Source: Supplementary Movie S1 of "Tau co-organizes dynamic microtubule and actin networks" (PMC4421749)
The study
The authors use purified proteins in cell-free assays to test how tau, a neuronal microtubule-associated protein, interacts with microtubules and with actin filaments.

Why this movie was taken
It belongs to the tests of tau on actin alone, with no microtubules present. Rabbit skeletal muscle actin monomers (0.4 µM, 30% fluorescently labelled, shown in greyscale) polymerize in a flow chamber on passivated glass, with profilin and 0.3% methylcellulose, at 26 °C. Left panel: no tau ("- tau"). Right panel: with recombinant human four-repeat tau ("+ tau"), 0.1 µM according to the movie legend and methods (the related figure legend says 0.4 µM). Only actin is labelled; tau is not visible. Imaging is by TIRF microscopy, which shows only filaments close to the glass surface. One frame every 5 s; the printed clock (min:s from the start of acquisition) runs from 00:00 to 31:35. Scale bar 10 µm.

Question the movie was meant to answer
Does tau affect the growth or the organization of actin filaments as they polymerize, compared with actin alone?

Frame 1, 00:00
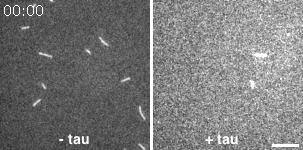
Actin monomers are assembling into filaments here from purified protein alone. Spontaneous nucleation is slow because dimers and trimers fall apart easily, and profilin suppresses it further. Once a nucleus survives, monomers and profilin-actin add mainly at the fast-growing barbed end. From known rate constants, 0.4 µM actin should extend a filament by roughly half a micrometre per minute, if most of it is polymerizable. Methylcellulose crowds filaments toward the glass, where TIRF can see them, and can itself favour bundling, so the chamber without tau is an essential control. Tau's basic repeat region, best known for binding microtubules, could also bind actin: it might alter nucleation or elongation, or hold filaments together side by side.

Both chambers are at an early stage, but polymerization began before the clock started. Without tau, about ten separate, fairly straight filaments, up to about 5 µm long, lie in varied directions. With tau, only two clear actin structures are present, one about 5 µm long and one shorter. They look thick, but the noisy, differently scaled image prevents reading thickness or brightness as bundling. Fewer filaments could mean less nucleation, an earlier start of imaging or chance; one frame cannot separate these, and growth rate is not yet measurable.

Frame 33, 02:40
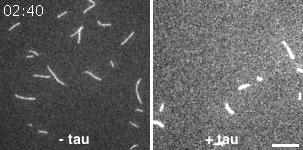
Actin is elongating and gaining new visible filaments in both chambers. Without tau, one filament that can be followed lengthens steadily from about 3.5 to 7.5 µm, roughly 1.5 µm per minute; the gradual gain suggests subunit addition rather than end-to-end joining. This exceeds my earlier estimate of half a micrometre per minute, perhaps because rate constants or the active actin concentration differ here. Filament number roughly doubles, through new nucleation, arrivals from solution, or both, since the filaments drift and rotate freely under the methylcellulose.

With tau, two structures become about nine, the longest about 7.5 µm. Tau therefore does not block assembly, though drift makes identities, and so growth rate, uncertain. The smaller population still fits weaker nucleation or simply a later start. Two tau-chamber filaments appear to meet in a V around 01:20, but no lasting side-by-side alignment follows; actin alone also forms V-shaped contacts, so touching is not evidence of crosslinking.

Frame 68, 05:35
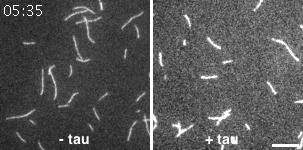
Actin keeps nucleating and elongating in both chambers, and the tau chamber is narrowing the gap: it now holds about 16 to 18 filaments or small clusters, against roughly 25 without tau. This weakens the idea of a strong, lasting block on nucleation and favours a delay or later start. A long filament with tau jumps from about 7.5 to 12 µm by 03:10 because a neighbour about 3 µm long comes up to its tip around 03:00 and joins it end to end; whether the two anneal or only overlap cannot be seen. The joined line then gains only about 1 µm over the next two and a half minutes. A control filament grows about 1.3 µm per minute after 04:10, so these few traces cannot show a tau effect on elongation.

With tau, two filaments join in a bent line at 04:35 but are apart by 05:05. Lower in that chamber, filaments gather into a branched cluster, partly doubled by 05:35, possibly early crosslinking. Control filaments also cross and briefly run parallel: one pair touches on and off from about 02:00 and lies side by side, still apart, by 05:00. Persistence of true overlap will be the test.

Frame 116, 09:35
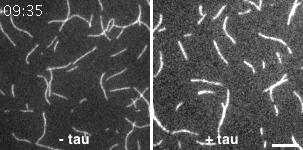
Tau now probably holds some actin filaments side by side while they keep growing. The doubled part of the cluster flagged at 05:35 becomes a thick rod with a splayed end by 06:15 and stays paired through 09:35, lengthening from about 8 to about 17 µm. A single filament extends past the remaining fork, so the partners are offset. This is about twice single-filament speed, perhaps because the partners grow or slide in opposite directions. A second pair meets by 07:35, crosses, zips into a thick arc by 08:55 and still shares a segment with splayed ends at 09:35, suggesting reversible contacts. Tau could bridge filaments directly or reduce their charge repulsion.

Control filaments also cross. One pair stays neighbours throughout, overlapping at 08:00, open again by 08:30 and crossed at 09:30, but it never stays zipped; more time is needed to exclude methylcellulose crowding.

Elongation looks similar: lengthening filaments that can be followed gain roughly 1 to 2 µm per minute in either chamber. Not every filament grows on. One in the tau chamber, visible from 06:35, stops at about 5 µm with one end fixed in place, so it is probably stuck to the glass there. Filament numbers rise with tau, while crossings and overlaps obscure the count in the control.

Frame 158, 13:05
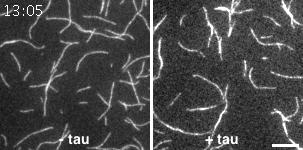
Tau-chamber filaments keep growing while joining into small, linked clusters, and some contacts prove reversible. The second pair from 09:35 separates into two arcs by 10:10, so that zippering was weak. The first rod persists, its fork no longer distinct, and becomes linked at both ends: a neighbouring filament touches its tip by 11:20 and shares a short segment with splayed ends by 13:05, while by 11:35 a filament at its base has joined another end to end into one long strand that remains beside the rod. A further filament touches the rod at about 12:25 but is free from 12:35 to 13:05. Higher up, filaments gather into a star-like cluster with thick arms and a splayed, overlapping chain. In other work tau grips actin filaments tightly overall, but through several short segments, at least two of which are needed for bundling (PMC5719408). A few bridges could thus fail where many along an overlap hold, though tau itself is unseen here.

The short filament with a fixed end still swings about that point at nearly unchanged length.

Control filaments also cross and overlap, one cluster lasting over a minute, so crowding still contributes; they mostly remain thin and crossed.

Elongation remains similar: the filament joining the rod grows from about 11.5 to 17 µm, roughly 1.5 µm per minute, against about 1.4 for a control filament.

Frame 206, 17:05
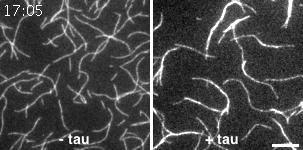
Tau-chamber filaments are now bundling more stably and linking into a network. The star-like cluster and splayed chain reorganize into an arch by 13:45. Its loose filaments zip together over about two minutes, leaving by 15:45 one thick arc with a small splayed end, which persists through 17:05. A second arm also stays thick, and by 16:25 a thin filament links it to a short thick segment and long filament below. Zippering probably reinforces itself: each new stretch of overlap allows more weak tau bridges, making separation less likely.

Near the first rod, a single filament nearly doubles in apparent length between 14:25 and 15:45, probably by overlapping a shorter neighbour rather than by subunit addition, and its other end stays on the rod. Such merging makes visible objects a poor measure of nucleation with tau.

Control filaments become denser and cross often but remain mostly thin, so crowding and contact alone do not produce comparable bundles here. Filament polarity within the bundles cannot be read.

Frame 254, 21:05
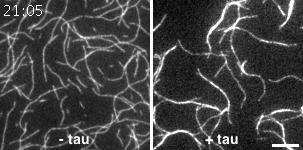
Tau-chamber bundles have become stable parts of a linked network, while single filaments still bind and release. The arch stays thick, and by 20:25 it and the neighbouring thick arm close into a loop. Below, two filaments running side by side at 20:25 merge by 21:05 into one thicker line with a short splayed tip, repeating the earlier zippering. The tip of a long single filament lets go of a bundled cluster at 18:05, rebinds it for about ten seconds or less near 18:25, at 19:00 and between 19:15 and 19:25, and is free again by 19:35; the same filament touches another at 19:45 and stays there. This suggests that a short contact, with few tau bridges, fails within seconds and forms again easily, while a long overlap seldom lets go of all its bridges together.

Control filaments keep accumulating and swing freely. One star-like crossing lasts most of this interval, so persistence alone is not a reliable test for tau; it may be entangled or stuck to the glass. Its arms stay splayed and thin, and filaments running nearly parallel remain mostly separate. What distinguishes tau is lateral zippering into thick bundles. Merging and crowding now prevent a fair comparison of growth rates.

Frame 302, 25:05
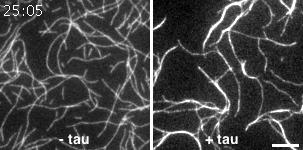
Tau-chamber actin now behaves as a restrained network, while control filaments remain a mobile crowd. The arch and its lower strands largely keep their places for four minutes, and close to half of the visible tau-chamber actin stays put over several minutes, against about a twentieth in the control. Even the control's star-like crossing is not fixed: it opens into a loop around 23:45 and gathers again by 24:25. Linked bundles resist bending and drift, and tau's probable bridges would add restraint. Sticking to the glass contributes at least locally, because the upper tip of the short thick segment sits where the short filament's fixed end has been since 06:35.

Zippering continues: the splayed arm beside the arch closes by 22:25 into a second thick bundle. It then runs roughly alongside the arch without merging along its length, perhaps because bundle stiffness and end attachments hold the two apart. A short filament makes a crosslink between two neighbouring strands, visible again at 24:25 and 25:05. Elsewhere a V-shaped contact has opened by 25:05, so weak contacts still release.

A side filament hanging from a long strand goes from about 6 to 12 µm between 24:25 and 25:05, too fast for subunit addition; it probably settled into view rather than branching.

Two control arcs run side by side at 25:05 yet stay separate.

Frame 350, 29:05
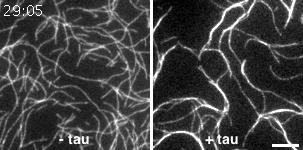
Tau-chamber actin is adding links to its network rather than changing its layout, with the arch and its neighbouring bundle largely holding their places. By 25:45 a separate thin filament runs continuous with the short thick segment's strand, and this path remains through 29:05. The long strand below the loop swings its free tip to the lower bundle around 26:25 and joins its hub by 27:05, staying attached. Flexible ends probably search by thermal motion until tau-bridged actin captures them. The thin strand left of the arch shifts its contact toward the arch's lower tip, so weak links still exchange.

Control filaments keep rearranging. The two parallel arcs lie almost together along their lower halves at about 25:55, then splay into a V by 26:05; they stay crossed near one point past 27:00 but do not zip, a direct contrast with tau. The star-like crossing has loosened since 25:45, which favours entanglement over permanent attachment to the glass. Filaments near the left edge do gather into a brighter, splayed band that recurs through 29:05, so crowding alone can produce local alignment, but not an extended network of thick bundles.

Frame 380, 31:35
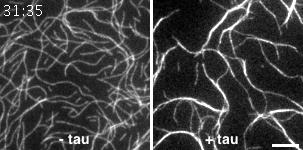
Tau-chamber actin is still consolidating: in the broad arc at the lower left, splayed strands draw together, leaving a smoother, thicker line by about 30:45 that holds to 31:35. A thin filament held at one end beneath it swings its free end down, touches the lower arch in several frames between 30:30 and 31:00, then hangs free to the end, so brief touches do not always lead to capture. The older arch and bundles barely move, while thin ends exchange contacts. By 31:20 a thin strand bridges a neighbouring strand and the tip of the short thick segment, and it is still there at 31:35. Further right, a loose side filament touches a curved one repeatedly from 30:20 and looks continuous with it only from 31:30, too briefly to call either a stable link.

Control filaments keep sweeping past one another. Several align into curved, brighter bands, with individual strands still visible, so methylcellulose crowding contributes to alignment.

Overall, tau left early elongation similar in the few filaments traced but changed organization, most likely by bridging filaments through many contacts. Its effect on nucleation remains unresolved, and these images show neither tau's location nor filament polarity.

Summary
Purified actin monomers nucleate and elongate into filaments, which profilin biases toward barbed-end growth and methylcellulose holds near the glass. At 00:00 about ten filaments are present without tau and two structures with it. By 05:35 both chambers are filling, and the filaments that can be followed while lengthening gain roughly 1 to 2 µm per minute in either chamber.

Organization then diverges. With tau, filaments meet, zip side by side and sometimes part: one pair zips by 08:55 and separates by 10:10, while another stays together from about 06:15. By 17:05 a thick arch and linked strands have formed. By 25:05 bundles form a restrained network that captures loose ends, and it is still consolidating at 31:35. Tau probably bridges filaments through many contacts, so long overlaps rarely release. Other work supports this: tau binds actin filaments through several short segments, and at least two are needed to bundle them (PMC5719408).

Without tau, filaments become a dense crowd that keeps moving and crossing. Some align into splayed bands late on, showing that methylcellulose crowding contributes; methylcellulose above 0.2% bundles actin alone in other work at much higher actin concentration (PMC2443286).

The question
The movie answers partly. For organization the answer is clear within this one pair of chambers: actin with tau forms thick, persistent, linked bundles, whereas actin alone remains mostly thin and separate despite denser crowding (17:05, 25:05, 31:35). The two chambers are shown at different contrast and tau-chamber bundles are clipped, so thickness is best judged against thin filaments in the same chamber, and the number of filaments per bundle cannot be read.

For growth, tau does not block assembly, and early elongation looks similar, but only a few drifting filaments could be traced, so a modest effect would be missed. Nucleation is unresolved: fewer filaments with tau at 00:00 and 05:35 could reflect a later start, and bundling later hides filament number. Direct bridging by tau is inferred, because tau is unlabelled and its concentration is reported inconsistently.

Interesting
First, short tau-chamber contacts release while long overlaps persist. One filament tip leaves and rebinds a bundle several times between 18:05 and 19:35, for about ten seconds or less at a time, suggesting cooperative zippering by individually weak bridges. I am moderately sure, since few events were followed. Labelled tau, a tau titration and optical-trap unzipping would test whether bundle lifetime rises with overlap length and bridge number.

Second, the tau network becomes progressively still. The share of visible actin that keeps its place over several minutes climbs from under a tenth around 10:00 to about half after 22:30, while it stays near a twentieth in the control. Crosslinks may restrain the network, but sticking to the glass contributes at least once: a short filament keeps one end in place from 06:35, and the short thick segment that forms there keeps that position to 31:35. The difference is clear, the balance of causes is not. Tracking filaments under flow, on differently passivated glass and without methylcellulose would separate these.

Third, at 31:35 the tau chamber has few loose short filaments and wide empty spaces, while the control has many. Bundles may capture new filaments, tau may reduce nucleation, or less actin may lie near the glass. I am unsure which. Pelleting total polymer, synchronized starts and seeded growth with two-colour actin would distinguish them, and could also show bundle polarity.

